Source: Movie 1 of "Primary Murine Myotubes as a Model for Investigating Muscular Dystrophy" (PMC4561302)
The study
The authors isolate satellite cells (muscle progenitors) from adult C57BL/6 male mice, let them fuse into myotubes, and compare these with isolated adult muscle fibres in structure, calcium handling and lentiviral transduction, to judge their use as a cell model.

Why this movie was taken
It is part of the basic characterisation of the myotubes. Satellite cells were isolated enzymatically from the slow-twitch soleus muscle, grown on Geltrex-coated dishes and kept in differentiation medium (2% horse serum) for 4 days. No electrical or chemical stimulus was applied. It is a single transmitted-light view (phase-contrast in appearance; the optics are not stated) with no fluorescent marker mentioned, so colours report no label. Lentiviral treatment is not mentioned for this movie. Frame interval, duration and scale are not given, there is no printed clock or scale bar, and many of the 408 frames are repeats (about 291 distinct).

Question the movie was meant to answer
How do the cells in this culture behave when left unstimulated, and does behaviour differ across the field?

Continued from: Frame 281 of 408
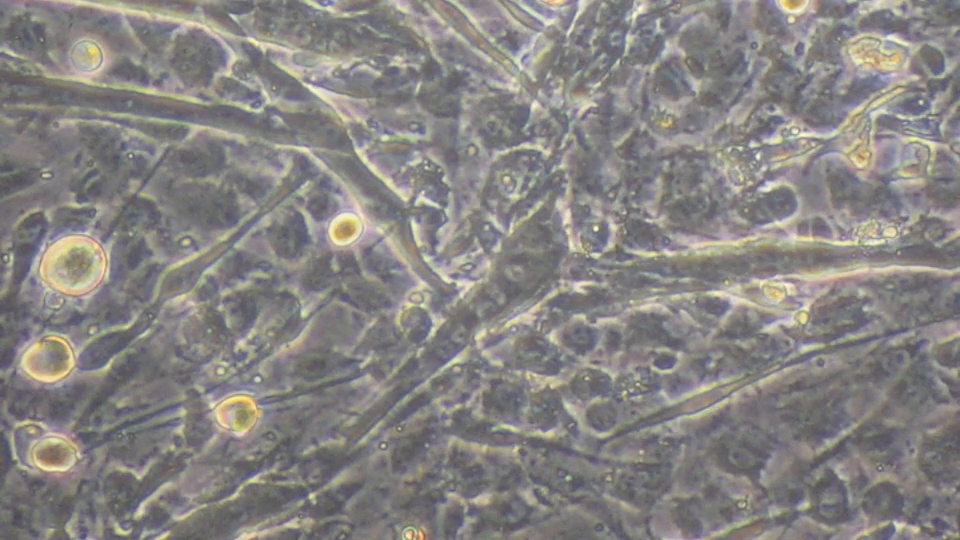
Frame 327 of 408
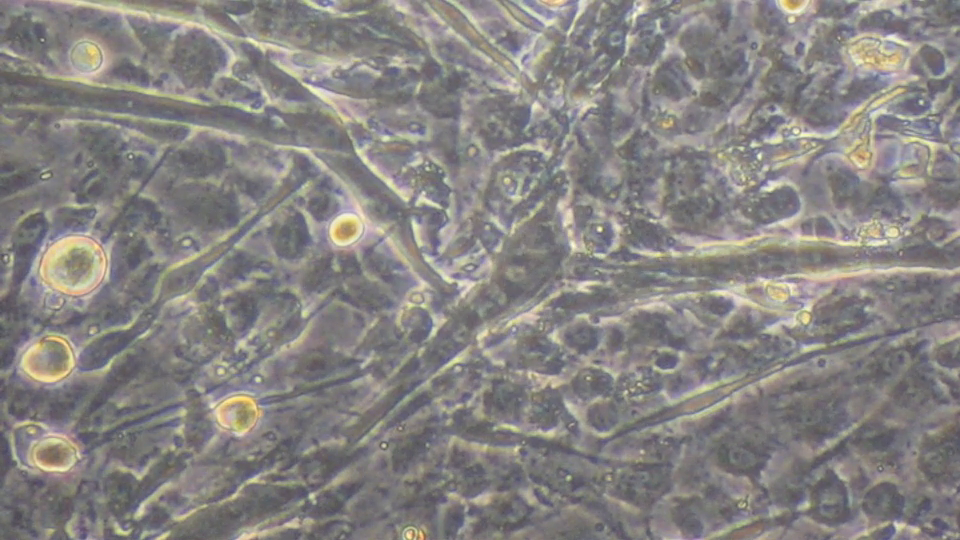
Two intermittent tubes fire here at separate moments. The broad tube beyond the opposite tube's lower end gives its third twitch at frame 319, about 146 frames after its second, pulling along its axis away from the junction and returning by frame 323. The thick tube beyond the junction then shortens for the tenth time at frame 327, about 50 frames after its ninth: the granular cell on its lower border and the cell at its base slip away from the junction, the junction's spot and nearby flat cells follow by less, and the large rounded cells stay nearly still.

The lower tube is back at rest before the thick tube moves, so neither is simply carrying the other. Probably, chance depolarisation or calcium leak triggers each one separately. The granular body beside the forked tube continues near frames 285, 295, 305 and 317, and the junction's broad body about nine times. All three twitches of the lower tube have fallen within about one image of a pull by the granular body, but with beats this frequent, so few events cannot show a link.

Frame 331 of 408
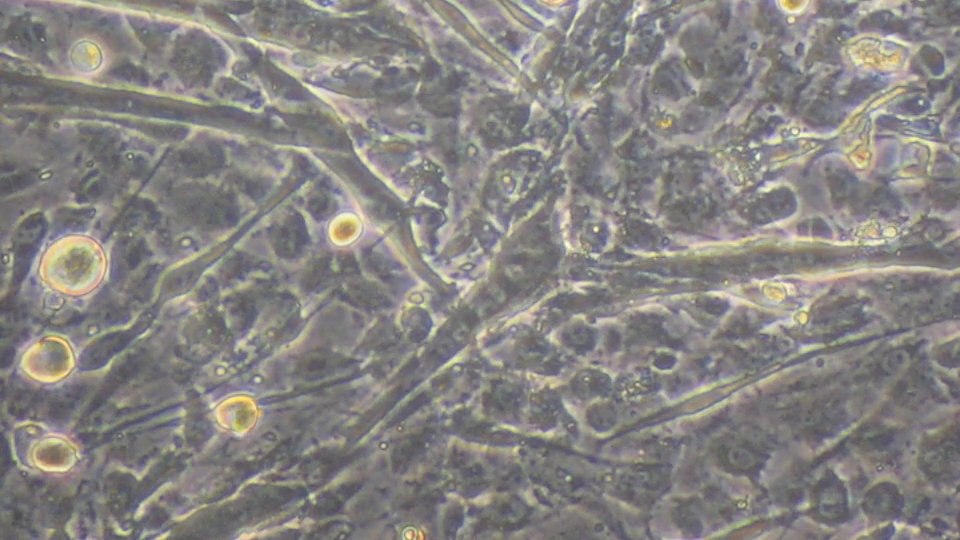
The thick myotube beyond the central junction relaxes, completing its tenth twitch. The cell with the bright granule at its base and the granular cell on its lower border stay pulled through frame 328. At frame 329 they have slid more than halfway back toward the junction, and by frame 331 they are at rest. The small bright body, the junction's spot and the flat cells just below return with them, while the large rounded cells barely move.

Recovery takes about two to four frames, as after earlier twitches, although the gaps before them varied widely. Irregular triggering with consistent recovery suggests that the start of each release is the variable part, whereas calcium clearance, myosin detachment and elastic recoil remain dependable. The granular body beside the forked tube reaches its own full pull at frame 329, as the thick tube lets go, so the two are out of step here. The junction's broad body beats at frame 331.

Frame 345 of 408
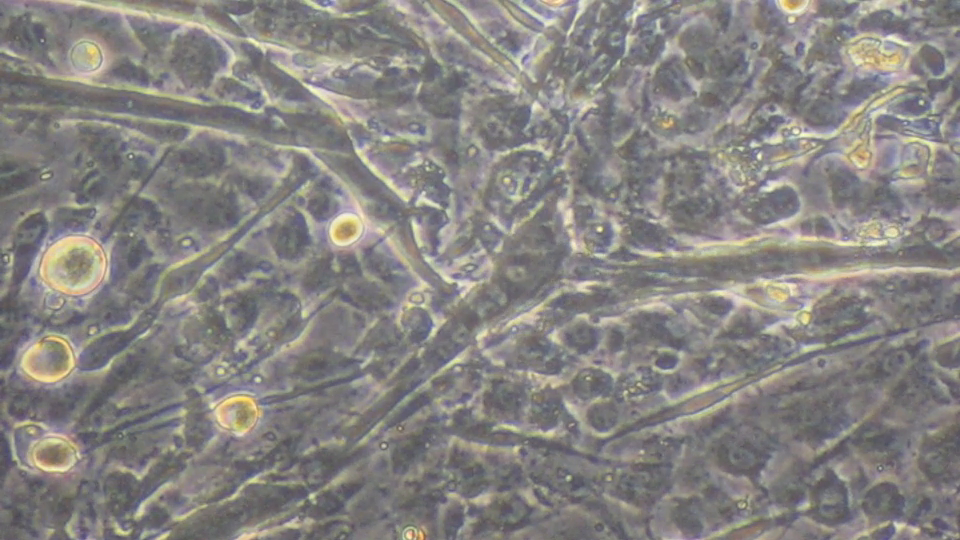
The thick myotube beyond the central junction shortens for the eleventh time. It rests after the last recoil, with its attached cells in place through frame 343. By frame 345 the granular cell on its lower border, the small bright body beside it and the cell with the bright granule at its base have slipped along the tube, away from the junction. The junction's spot and the flat cells below are clearly drawn after them, and the debris farther above slightly. The large rounded cells barely move. The tube's base again looks smoother and straighter, from tension or motion blur.

This onset comes about 18 frames after the tenth, longer than the gaps of about ten in the opening run and shorter than the long lulls, which fits loosely timed intrinsic firing. The tube has shown before that it can recover within about ten frames, so its calcium store is unlikely to limit the rate here. The granular body beside the forked tube pulls near frame 341 and is at rest at frame 345, so this twitch does not need its beat. The junction's broad body beats near frames 337 and 343.

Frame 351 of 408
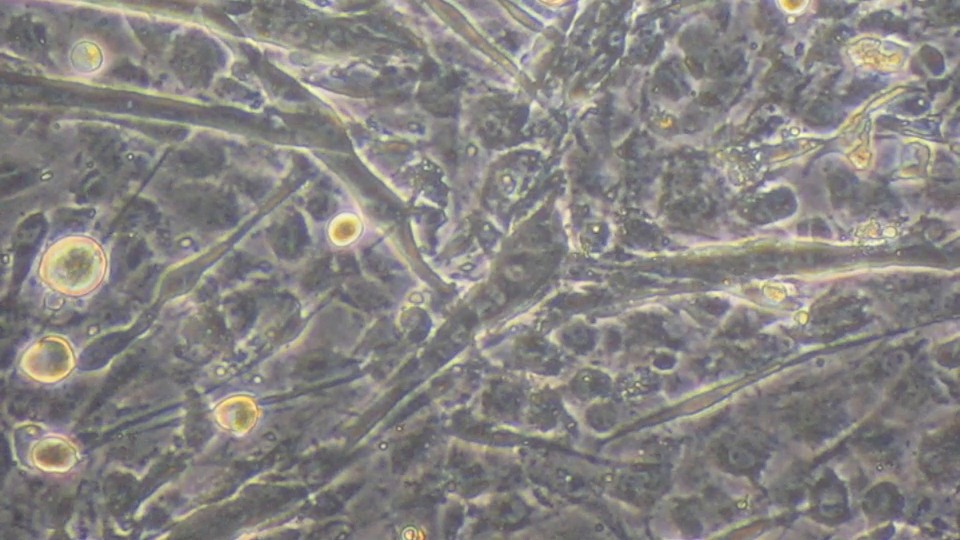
The thick myotube beyond the central junction relaxes, completing its eleventh twitch. The granular cell on its lower border and the cell with the bright granule at its base remain mostly pulled through frame 348, then slip back toward the junction at frame 349 and settle by frame 351. The small bright body follows and fine detail returns along the tube's base. The debris farther above recoils by a smaller amount, and the large rounded cells barely move.

The tube again regains its length after firing twice in quick succession, without visible summation into a sustained contraction. Probably, calcium reuptake frees actin from myosin and the stretched attachments restore length, as before. The granular body beside the forked tube is at rest while the thick tube lets go, then pulls alone at frame 351, and the junction's broad body beats near frame 347. Both neighbours therefore keep their own rhythms through this twitch.

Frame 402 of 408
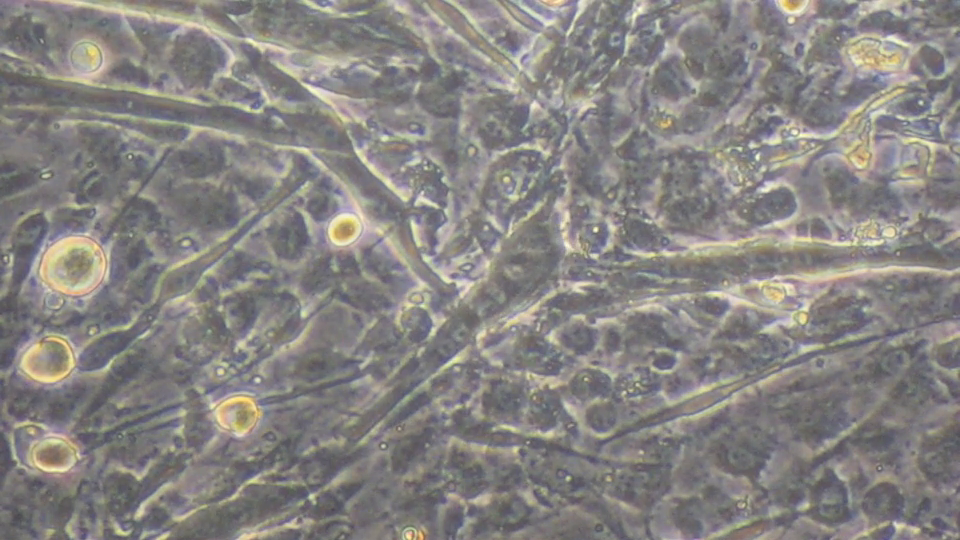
The thick tube beyond the junction and the broad tube beyond the opposite tube's lower end rest, with no further twitch, while the other two sites go on beating. The granular body beside the forked tube pulls near frames 363, 377, 389 and 401, now 12 to 14 frames apart, compared with about ten early in the movie. The junction's broad body shortens about ten times at nearly its earlier rate. A small jolt of the whole field near frames 397 to 400 is stage movement and not contraction.

The granular body's pulls have lengthened in interval without clearly weakening, which suggests slower triggering, perhaps a slower pacemaker depolarisation or calcium refill, with the contractile machinery still intact. Cooling on the microscope stage could do this, but the junction's rate has hardly changed, so a cause within that body is more likely. The thick tube keeps its resting length, so its last twitches left no visible contracture.

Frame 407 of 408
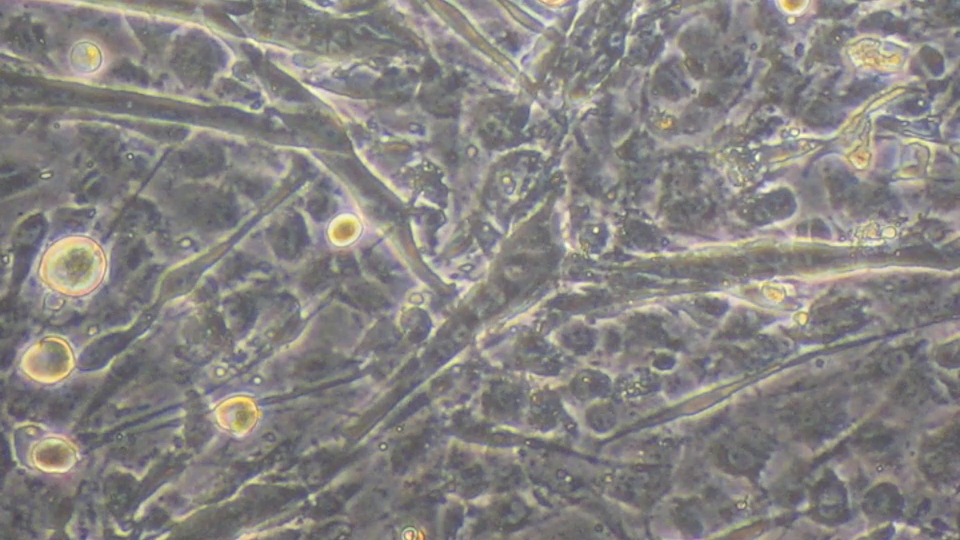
The movie ends with the culture still partly active. The granular body beside the forked tube finishes its last pull at frame 403 and lies at rest by frame 405, and the junction's broad body is still beating at frame 407. The thick tube beyond the junction and the broad tube beyond the opposite tube's lower end stay at rest.

Across the movie at least four sites contracted without stimulation, each with its own pattern. The junction's body beat about every 5.4 frames and the granular body about every 10, while the thick tube twitched eleven times and the lower tube three times at uneven intervals. Some beats coincided, but each site also contracted while the others rested, so activity is largely independent. In rat cultures, by contrast, neighbouring young myotubes often fire together and seem electrically joined (PMC5095645). Here such links are probably few or weak. The forked thick tube showed only small movements timed with its neighbours' beats, so whether it is immature, untriggered or firmly anchored remains unknown.

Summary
Soleus satellite cells have fused into myotubes, long syncytia among flat cells that are probably myoblasts and fibroblasts. At least four sites contract without stimulation. The junction's broad body beats about every 5.4 frames throughout, its upper tip and the tube opposite drawing together. A broad granular body beside the forked tube, probably also a myotube, pulls 39 times, about every 10 frames early and 12 late. The thick tube leaving the junction twitches eleven times, near frames 3, 11, 22, 33, 43, 129, 151, 191, 277, 327 and 345. A broad tube beyond the lower end of the opposite tube twitches three times, at frames 153, 173 and 319. Twitches recoil within a few frames, and adhering cells are carried along by amounts that fade with distance.

From other work, spontaneous contractions of young myotubes accompany action potentials (PMC5095645). Calcium from the sarcoplasmic reticulum lets myosin engage actin, and SERCA reuptake allows relaxation. That sequence probably operates here, but neither calcium nor voltage was measured. Most images are shown twice and the frame interval is unknown, so rates cannot be given in real time.

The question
The movie answers it well. Unstimulated, the culture is spontaneously active, and behaviour differs strongly across the field: two sites are nearly regular, two are intermittent, and the flat cells move only passively. Frames 54–104 show this best, with the thick tube resting while the junction and the granular body beat on. Frames 173 and 345 show the lower tube and the thick tube each twitching while the other rests.

It does not show why sites differ. The forked tube, which shows only small movements in time with its neighbours, may be immature, untriggered or firmly anchored. Force and the proportion of contractile tubes remain unknown, and the junction's beat is sampled by fewer than three separate images per cycle, so its true rate could be higher.

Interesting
First, the thick tube does not shorten evenly. During a twitch its surface moves most around the middle, less at the junction and little at the far end, so the far half shortens and the near half is stretched. Confidence is fairly high for the movement and moderate for the cause. Staining sarcomeres along the tube after filming would test whether the near half is less mature.

Second, the thick tube and the granular body pull in the same image at frames 33, 43, 129, 151 and 191, but not in the other twitches. Overall the timing cannot be told from chance. In rat cultures neighbouring myotubes often fire together and seem electrically connected (PMC5095645), so weak coupling is possible. Long voltage recordings at both sites, with and without a gap-junction blocker, would test this.

Third, the granular body's rhythm slows by about a fifth while the junction's barely changes, which suggests separate pacemakers. Confidence is moderate for the slowing and low for the cause. Calcium imaging at controlled temperature, with partial ryanodine-receptor block, would show whether store refilling or membrane depolarisation sets each rate.

